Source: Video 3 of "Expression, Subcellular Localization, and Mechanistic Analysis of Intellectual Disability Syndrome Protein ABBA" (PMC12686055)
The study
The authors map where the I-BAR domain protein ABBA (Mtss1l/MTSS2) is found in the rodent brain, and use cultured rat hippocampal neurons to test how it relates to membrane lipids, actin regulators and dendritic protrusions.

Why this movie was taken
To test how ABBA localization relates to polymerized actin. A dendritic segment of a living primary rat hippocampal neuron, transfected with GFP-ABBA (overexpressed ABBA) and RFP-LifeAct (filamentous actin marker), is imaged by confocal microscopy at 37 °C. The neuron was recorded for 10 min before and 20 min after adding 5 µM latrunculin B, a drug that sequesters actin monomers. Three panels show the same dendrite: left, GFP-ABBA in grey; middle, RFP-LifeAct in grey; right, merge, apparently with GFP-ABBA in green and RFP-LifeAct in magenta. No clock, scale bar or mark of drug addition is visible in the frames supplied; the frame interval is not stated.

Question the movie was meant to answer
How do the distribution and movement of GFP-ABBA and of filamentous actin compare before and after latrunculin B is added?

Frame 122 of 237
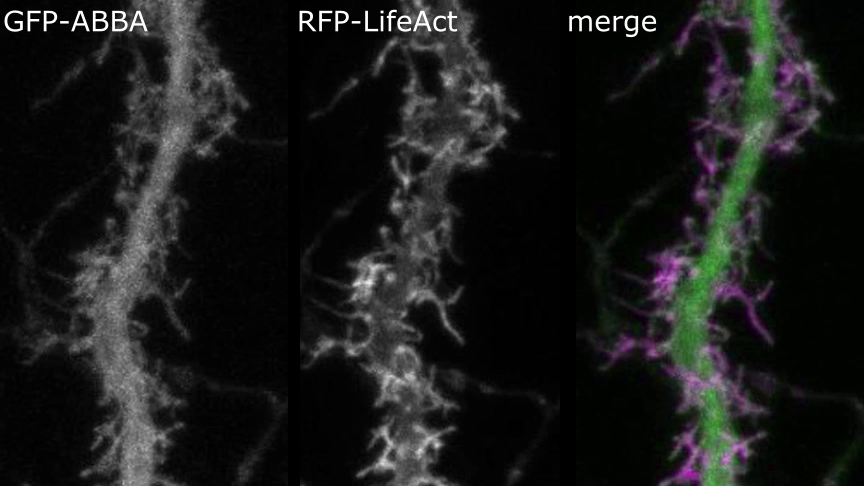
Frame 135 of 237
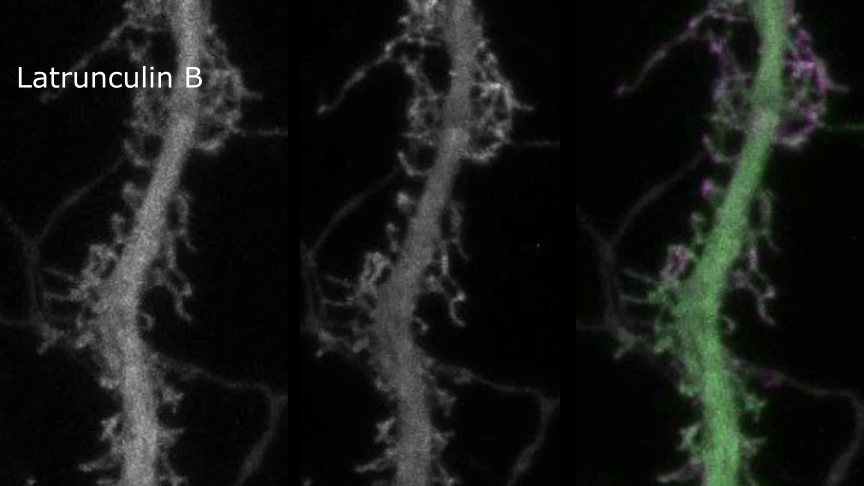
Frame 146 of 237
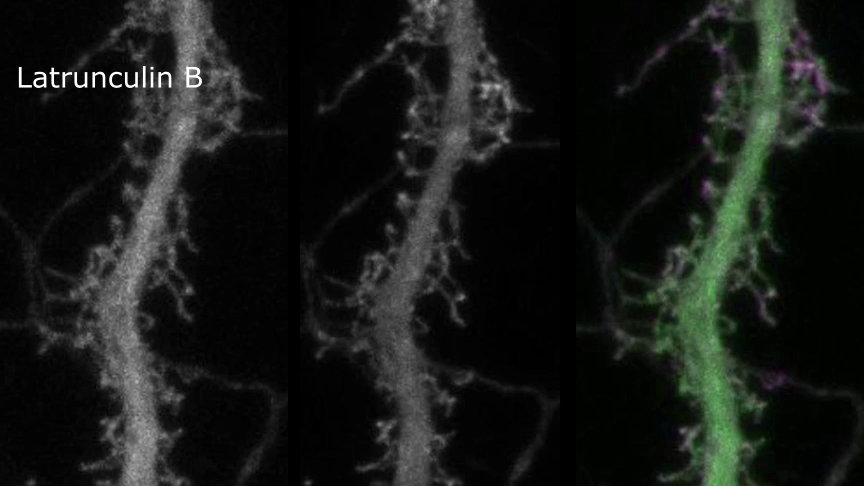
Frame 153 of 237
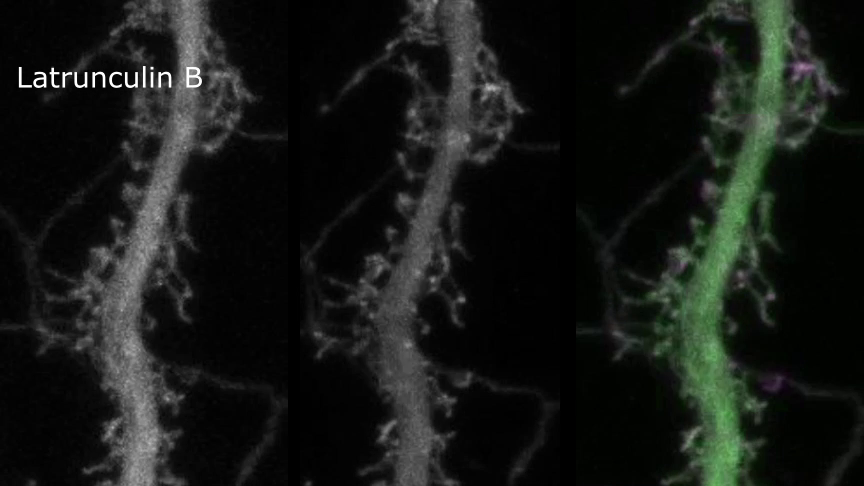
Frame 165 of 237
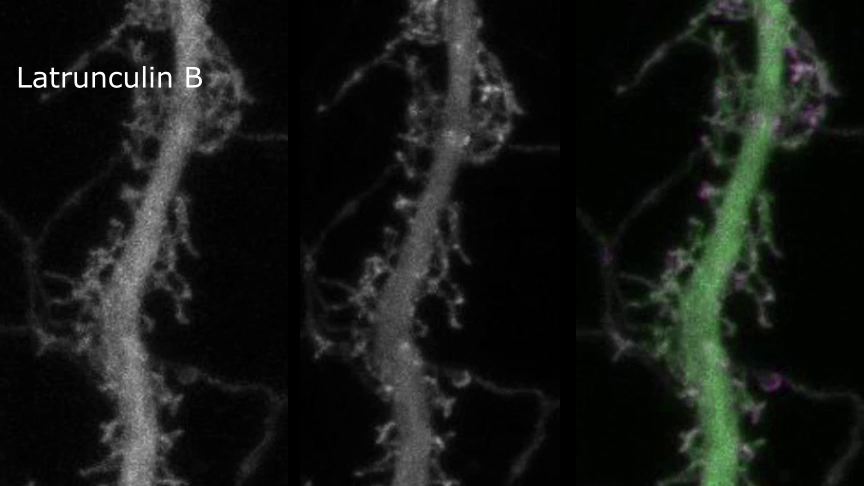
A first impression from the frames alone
A patch of short ABBA-dominated, LifeAct-poor knobs first becomes evident at the drug step. Seen: in the last untreated image the convex side of the bend has a gap and a few LifeAct-positive processes. From frame 129, and clearly from 142, short knobs and stubs crowd there. They are the most ABBA-dominated protrusions in the overlay and stay so to the end, while LifeAct returns in neighbouring processes. Known: I-BAR domains favour outward-bending membrane. Inference: loss of cortical filaments may let overexpressed ABBA push out or stabilise membrane with little actin, or membrane from collapsed protrusions may pile up here. The earlier notes treat these only as surviving protrusions, not as possible new ones. The main alternative is that refocusing at drug addition exposed knobs already there.

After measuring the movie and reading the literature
Most knobs at the bend were already there
Most of the short knobs that seem to appear at a dendrite's bend when an actin-dissolving drug is added match protrusions already there, and they turn green in the overlay because the actin marker fades from protrusions everywhere, although the fine pattern at the bend does change at that moment.

Overexpressed ABBA covers this dendrite with filopodia and ruffles. The first reader thought that short ABBA-rich, actin-poor knobs first became evident at the outer side of a bend when latrunculin B was added, and that this membrane-bending protein might push them out. The decisive tests, a membrane marker, vehicle addition and z-stacks, cannot be run: there is one dendrite and one drug addition, and neither of the two other movies contains the drug.

The file has 39 distinct images, 20 before the large step at frame 122 to 123 and 19 after. The view moves about ten pixels there, so images were registered and panel offsets corrected.

Most knobs are not new. The same bend carries horizontal processes, a ring, a Y-shaped process and basal knobs before the drug. Thirteen of 15 local ABBA maxima just after the step match one of the last three images before it; in the core, 8 of 10. This is near the pre-drug average of 0.87, but chance in such a crowded patch is already 0.54 and 0.47. Stronger evidence is that the number of maxima does not rise, 11.6±1.6 before and 11.4±1.5 after, and that ABBA beside the shaft falls from 0.57 to 0.45 of shaft level.

Some measurements go the other way. With strict matching, only 7 of 21 maxima agree at the step, fewer than at any of 19 earlier steps; local alignment brings this back within range. Yet even then the core patch correlates less across the step, 0.757, than across all 19 earlier steps. Something there did change. Rearrangement as actin is lost, a view change or an unshown gap could each do this; two nearby neurites show no focus change, but focus at the bend is untested.

The colour change is real. ABBA relative to LifeAct at the bend rises from 0.57 to 0.91 of the shaft ratio, and all six zones move the same way; the upper right, at 1.00, is greener. So the knobs approach the shaft's colour rather than exceed it. That LifeAct was released from lost filaments is inference.

The paper already reports LifeAct loss, ABBA retention and freezing, and Fig. 5f shows this bend crowded before and after. The nearest other paper, PMC2682576, cites less dynamic I-BAR filopodia under low doses of actin drugs, and shows retraction at a higher latrunculin dose.

I judge this mainly surviving protrusions losing their actin marker, about 75% likely. New ABBA-made knobs keep about 7%.

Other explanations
1. ABBA pushes out new actin-poor knobs (first reader). For: core correlation lowest at the step; 2 of 15 bend maxima and 2 of 10 core maxima have no match in the last three images. Against: number of maxima unchanged, ABBA falls, the ratio does not exceed the shaft as a whole. About 0.07.
2. View or focus change, or an unshown time gap at drug addition, changed the visible pattern. For: the view moves about 10 px; the core change fits this as well as drug-driven rearrangement. Against: edge contrast of two thin neurites after the step (0.155, 0.181) lies inside pre-drug ranges (0.134-0.179, 0.147-0.190), but these lie off the bend, so local focus remains untested. About 0.13 as the main cause.
3. Membrane of collapsed protrusions piles up. Against at the bend: ABBA falls. For, just below it: ABBA rises at images 20-21, within its earlier range. About 0.05.
4. Panel misalignment makes the green. Merge channels agree within about 1 px except image 15 (2 px or less), and the grey panels show the same change. Not the main cause.

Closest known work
Nearest: PMC12686055 (source, opened): same dendrite; reports ABBA retention, LifeAct loss and freezing; does not discuss the bend. Left as new: only a larger-than-usual local change in the core patch at the drug step in one dendrite, cause untested.
PMC2682576 (opened in part): I-BAR domain of IRSp53 in melanoma cells; cites that low doses of actin drugs do not eliminate I-BAR filopodia but make them less dynamic; 2 µM latrunculin B retracted all protrusions. Differs: cell type, domain only.
PMC3031527 (opened in part): neuronal spines keep length but lose head width after 5 h latrunculin. Differs: no ABBA, hours.
PMC3230579 (opened in part): latrunculin-resistant M6a tubules, unrelated protein.
PMC8716821 (opened in part): I-BAR review; no latrunculin passage returned.

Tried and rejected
LifeAct zone values of a check were rejected (6-row panel offset) and redone. My first conclusion that the step matched like ordinary steps rested on one threshold and tolerance; testing others showed that it depends on them, so it is withdrawn and the confidence lowered. A focus change was not detected in two thin neurites, but was not tested at the bend itself. Merge ratios in Videos 1 and 2 were inconsistent: periphery not LifeAct-rich in one, LifeAct-rich in the other, so they give no support.

